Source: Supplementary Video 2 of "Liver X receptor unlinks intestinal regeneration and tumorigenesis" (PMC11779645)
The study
The authors use mice and organoids to test what the liver X receptor (LXR), a nuclear receptor that controls cholesterol handling, does in the intestinal epithelium after damage and in tumours.

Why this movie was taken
It is the vehicle (DMSO) condition without EGF in a replating experiment; companion movies show medium with EGF plus DMSO, and medium without EGF plus the LXR agonist GW3965. Small-intestinal crypts from wild-type mice were grown as primary organoids in NR medium (Noggin and R-spondin, no EGF) with DMSO, then digested to single cells. 10,000 live cells were reseeded in a 20 µl Matrigel dome in the same medium; a WNT surrogate and Y-27632 were added for the first 3 days only. Images are greyscale bright-field from an Incucyte live imager, with no fluorescent marker. Single panel, one frame every 6 h, clock at lower right running from 0d 0h to 6d 0h. Scale bar 1.70 mm; field 7.23 x 5.65 mm.

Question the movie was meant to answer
What do single intestinal cells do over six days after replating without added EGF or LXR agonist, in number, size and shape of any structures?

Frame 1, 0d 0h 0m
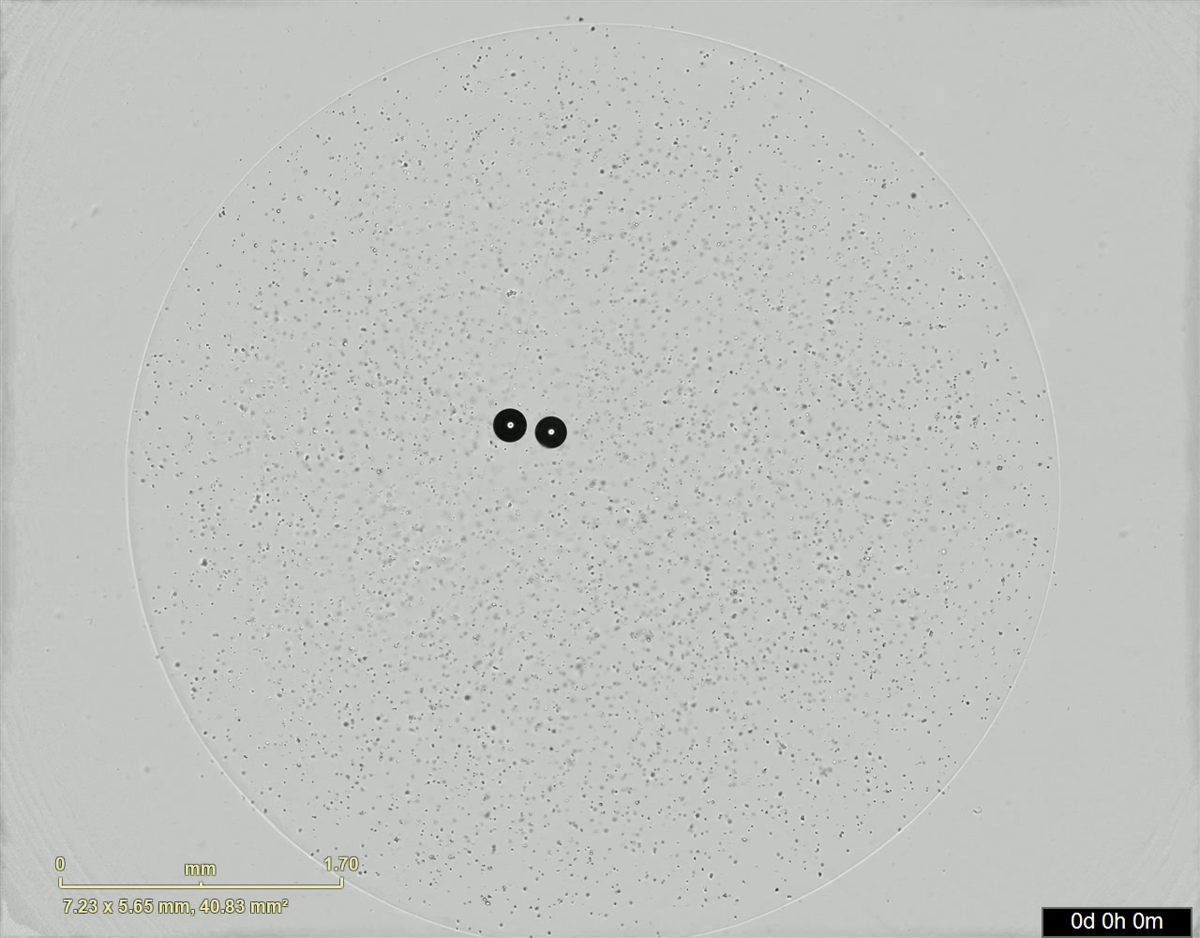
The small-intestinal epithelium renews itself from Lgr5+ stem cells at the crypt base. WNT signalling, amplified by R-spondin, keeps these cells stem-like, Noggin blocks the BMP signals that push them to differentiate, and EGF normally drives their proliferation, with Paneth cells supplying some WNT and EGF of their own. Digesting organoids to single cells removes both this niche and the cell contacts. Detached epithelial cells tend to die by anoikis, which the ROCK inhibitor Y-27632 limits, while the WNT surrogate stands in for lost Paneth-cell WNT. A survivor must therefore divide, polarise around a lumen and, in other organoid work, pass through a regenerative, fetal-like state before it rebuilds a crypt. The experiment asks how often that succeeds without added EGF or LXR activation, leaving only whatever ligand the cells make themselves.

At time zero the cells are dissociated and have built nothing. Thousands of separate, rounded specks, most roughly the size of a single cell, are scattered through the Matrigel dome, with a few small clumps and no lumen or bud; those lying at other depths look blurred. Bright-field cannot tell stem from differentiated cells, or reliably living from dying ones. The two large dark discs are air bubbles, not cysts.

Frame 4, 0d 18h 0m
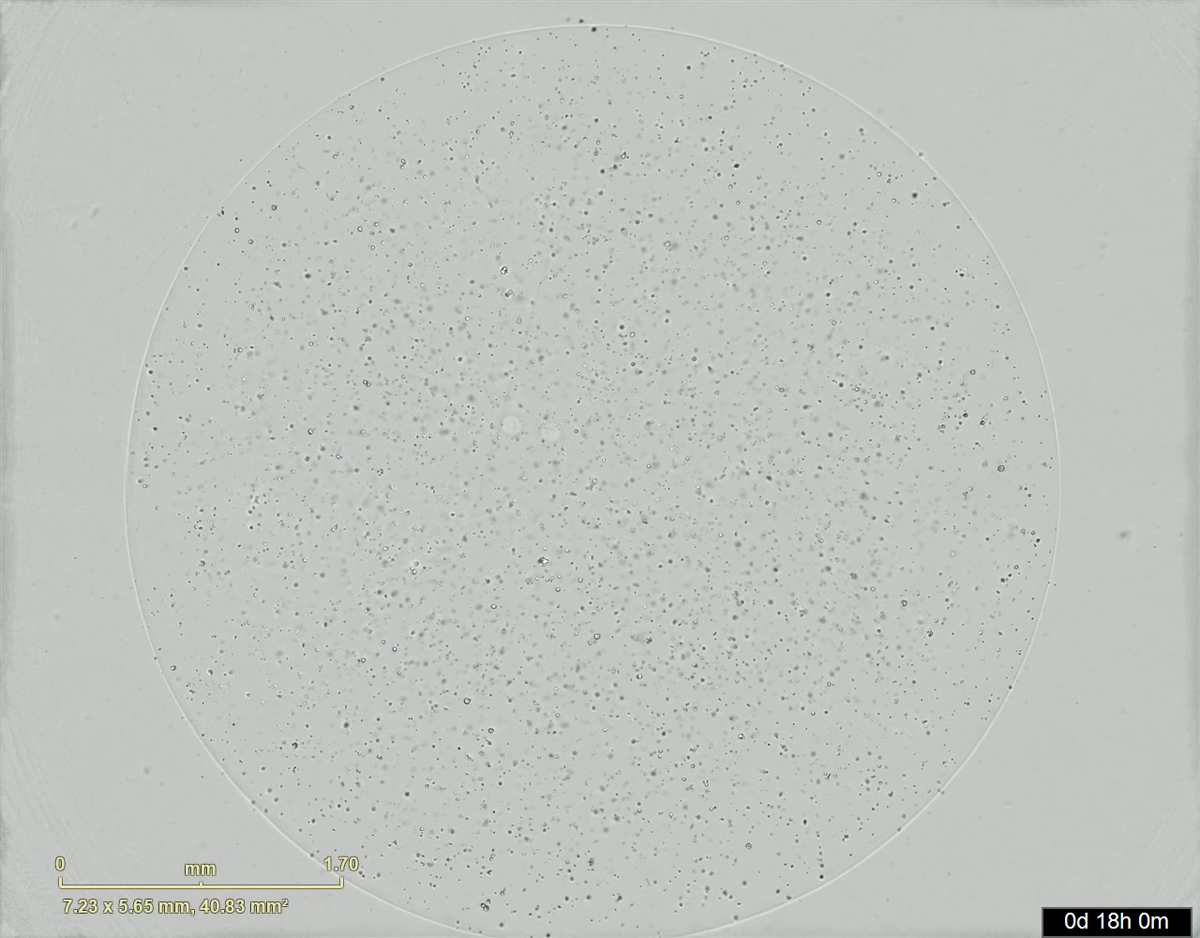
A minority of the cells have survived dissociation and begun to grow, while most remain small. By 12 h, and more clearly at 18 h, scattered specks have become larger and sharper-edged, some with a bright centre inside a dark rim, though the biggest are still only a few cell widths across. Under WNT surrogate and ROCK inhibition, survivors are probably spreading their contacts with the matrix, swelling and starting their first division or two; the time is long enough for one or two cycles, but no individual division can be resolved. The bright centres might be early lumens, yet a rounded refractile cell focuses light in the same way, so they do not prove polarity.

The remaining small specks probably include dying or dormant cells and debris, which bright-field cannot separate. The structures stay scattered, without obvious gathering into large aggregates, so growth within each survivor or small clump is the likelier source of the enlargement. Whether it continues without added EGF is still open.

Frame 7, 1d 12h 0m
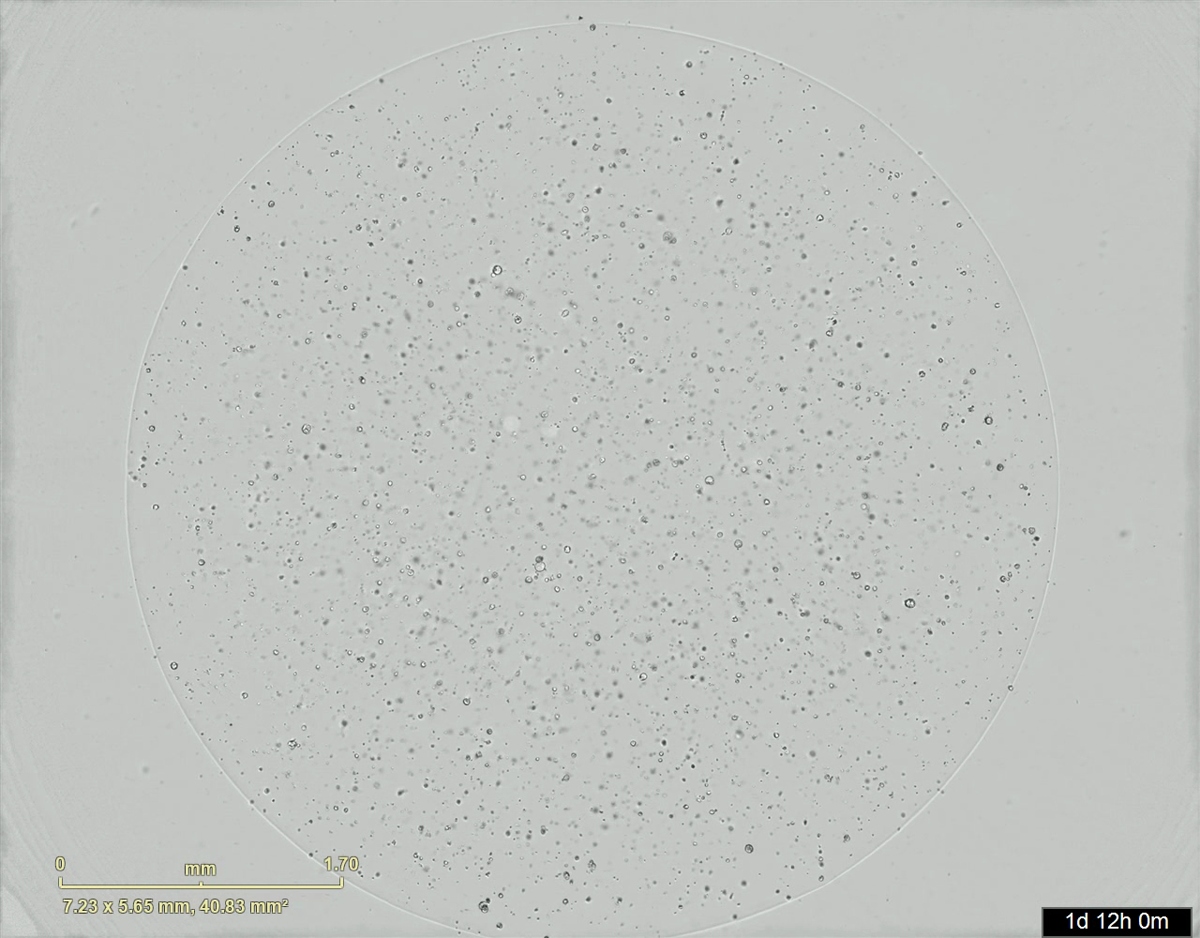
More survivors are now building small, round, multicellular-sized structures, so early growth is proceeding without added EGF. Many scattered specks enlarge gradually over these 18 h into spheres with a dark rim and paler centre, mostly about 30-50 µm wide and a few near 60-70 µm. That is too large for a single epithelial cell, which makes division within survivors likely, though small starting clumps may have given the biggest ones a head start: one irregular clump had already rounded up by 1d 0h.

The rim and pale centre now fit a young epithelial cyst better than they did at 18 h. Its cells would seal junctions, turn their apical sides inward and pump ions, with water following into a lumen. None shows a bud, as expected while WNT surrogate acts throughout the sphere. Self-made EGF-family ligands probably sustain division. Most specks remain small and probably include dead or arrested cells.

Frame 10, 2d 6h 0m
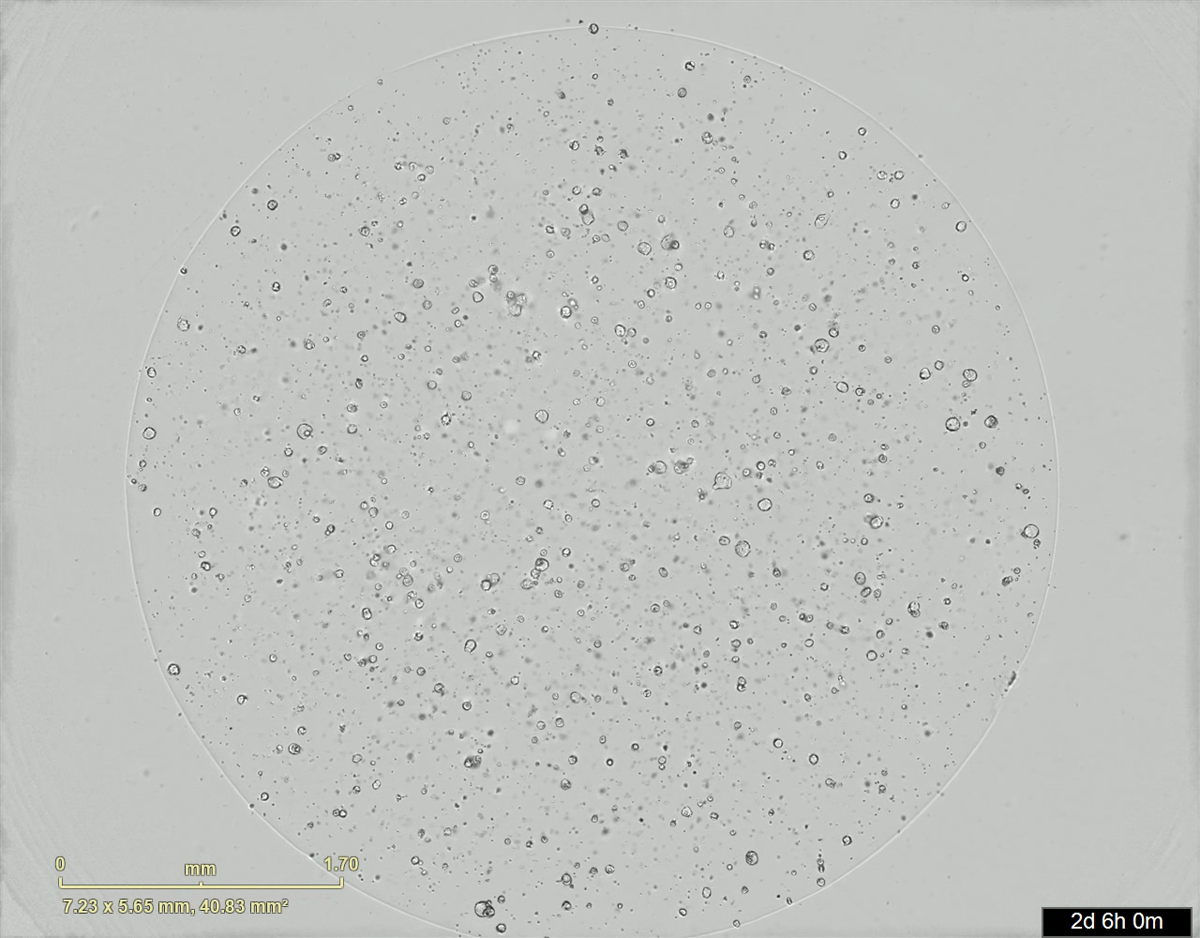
The survivors have moved from first divisions to rapid cyst expansion. Hundreds are now clear spheres with a thin, sharp rim and pale interior, typically 50-70 µm wide, the largest near 100 µm. Some have roughly doubled in diameter while staying in place, although a focus difference may exaggerate how many have newly emerged. This strengthens the earlier reading of a hollow epithelium: a monolayer doubling in diameter needs about four times the wall area, so division, cell flattening and fluid pumped into the lumen probably all contribute. Where neighbours have grown into contact, fusion is possible but not resolved.

Sizes now diverge widely, and many specks have barely changed. Founders probably differ in stemness, damage or self-made EGF-family ligand. A few dark, irregular structures may hold shed or dying cells. No convincing bud appears; WNT surrogate and Y-27632 are still present, so growth without this support remains untested.

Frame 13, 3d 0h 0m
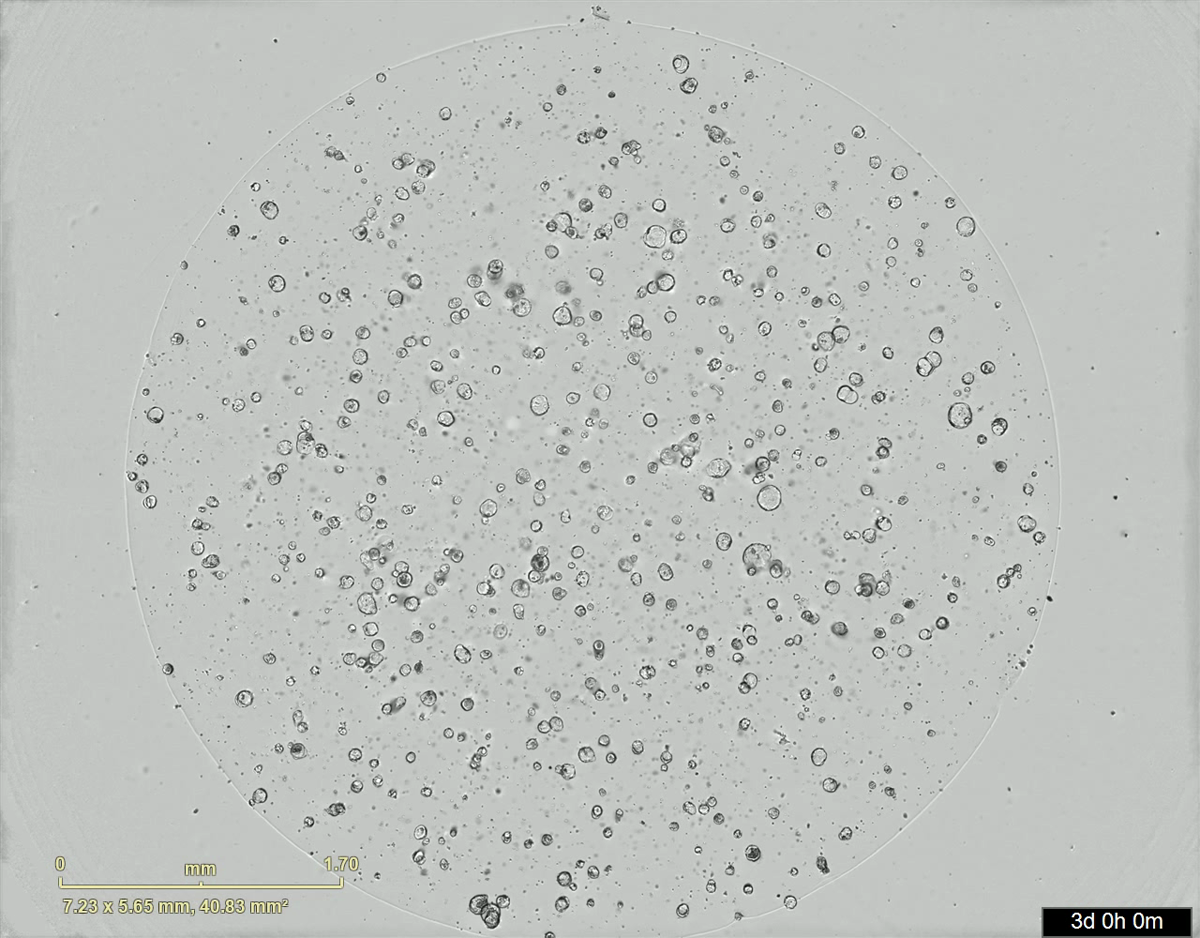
The cysts are still inflating and growing through the last stretch of WNT surrogate and ROCK inhibitor support. Typical spheres are now about 70-100 µm wide and a few reach about 140-150 µm. One cyst roughly doubles its diameter in 18 h, which means about four times the wall area and eight times the enclosed volume. Division alone would need about two full cell cycles in every wall cell, so cell flattening under fluid pressure probably adds to proliferation. The thin rims and clear interiors of the largest cysts fit this.

Growth is steady across the interval but uneven between founders: many spheres enlarge modestly and numerous specks remain inert. More structures have dark or granular interiors, particularly where cysts touch. These could hold shed, dying cells or have thicker walls, but overlap in depth looks similar. The cysts stay round or slightly irregular, with no convincing crypt bud, so patterned Paneth and stem cell zones are not evident.

The first clear losses appear in the last 6 h: a few small cysts at or near the gel edge, still smooth at 2d 18h, are shrunken and dark at 3d 0h. New debris settles around the dome in the same 6 h, so the medium was probably exchanged then, as the scheduled end of WNT surrogate and Y-27632 would require. The coming days test what the cysts can sustain themselves.

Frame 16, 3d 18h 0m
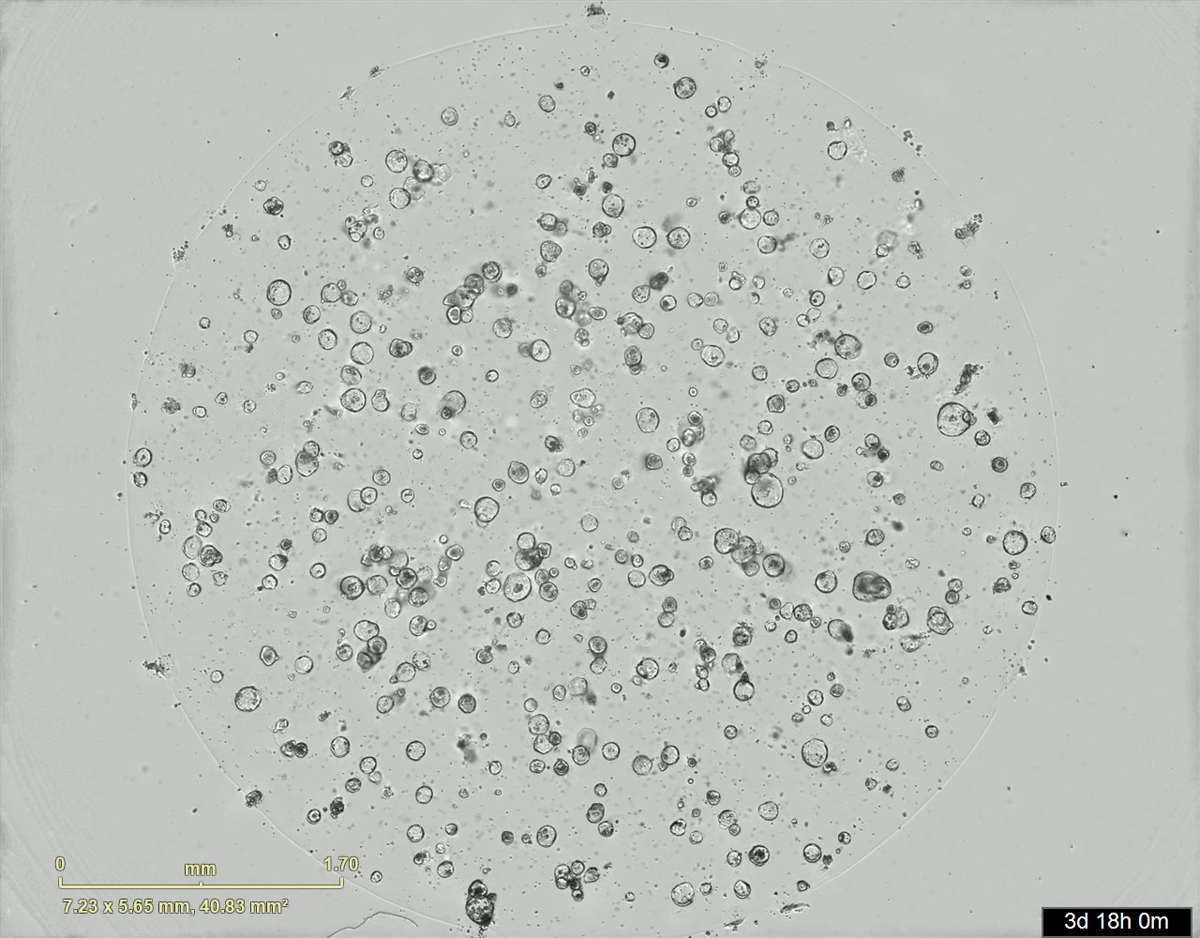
Most cysts inside the dome keep expanding after the scheduled end of added WNT surrogate and Y-27632, so their growth does not stop with that support. Typical spheres now reach about 100-150 µm and the largest about 200 µm. Residual WNT signalling could carry them, or newly formed Paneth cells could supply WNT and EGF-family ligands, with R-spondin amplifying the WNT. Neither source is visible here.

Growth now runs alongside loss. Near the dome margin, smooth cysts give way to dark, granular clumps or scattered cells, many by 3d 6h, and a few further in follow. These epithelia have probably ruptured. The abrupt onset beside a probable medium change points to handling of the thin gel edge; withdrawal of Y-27632, which restores actomyosin tension, may contribute. Rupture need not be final. At the site of one touching pair only a crumpled cyst and spilled cells remain at 3d 6h; by 3d 12h a single round cyst lies there and it is growing again at 3d 18h, so the epithelium has probably resealed.

Inside the dome, more cysts contain dark spots or cores, consistent with dying cells shed into closed lumens, although thicker walls or overlap remain possible. Crowded cysts bulge through contact, but one isolated, thick-walled cyst carries a small pointed projection by 3d 18h, possibly the first attempt at a crypt.

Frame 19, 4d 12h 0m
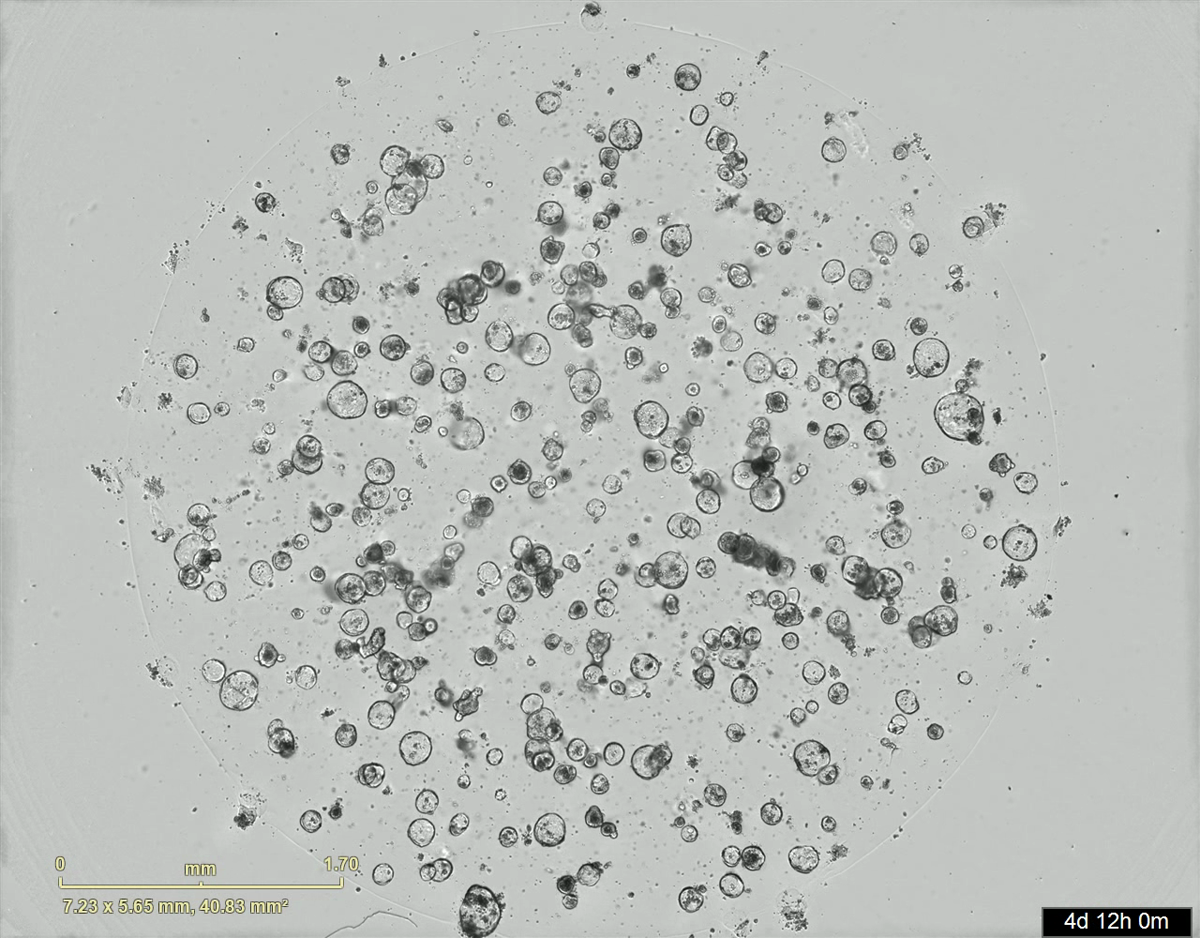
Crypt-like budding begins while many cysts keep growing, about 36 h after the scheduled end of WNT surrogate. Typical cysts reach about 120-180 µm, and the largest grows from about 200 to nearly 300 µm, doubling its wall area. Division and continued fluid pumping probably both contribute, supported by ligands the epithelium makes itself.

A minority, mostly dark, thick-walled cysts about 100-130 µm wide, stop growing as spheres. One is still round at 4d 0h, carries two blunt knobs at 4d 6h and four longer arms at 4d 12h; the small projection seen earlier on an isolated cyst rounds into a bud over the same hours. Separate outgrowths that lengthen while the body stays intact fit crypt buds better than collapse or contact. As uniform WNT stimulation fades, Paneth cells could create local signalling zones where cells constrict apically, but no cell type is visible. A narrow neck links two other structures by 4d 6h, and contact could explain that shape.

Some large cysts now lose fluid. One clear sphere of about 250 µm narrows to about 200 µm in 6 h, and a thin-walled cyst within a row of touching ones empties by 4d 12h as the row darkens. At the dome margin more cysts disintegrate into scattered granules, and many lumens hold dark material, probably shed dying cells.

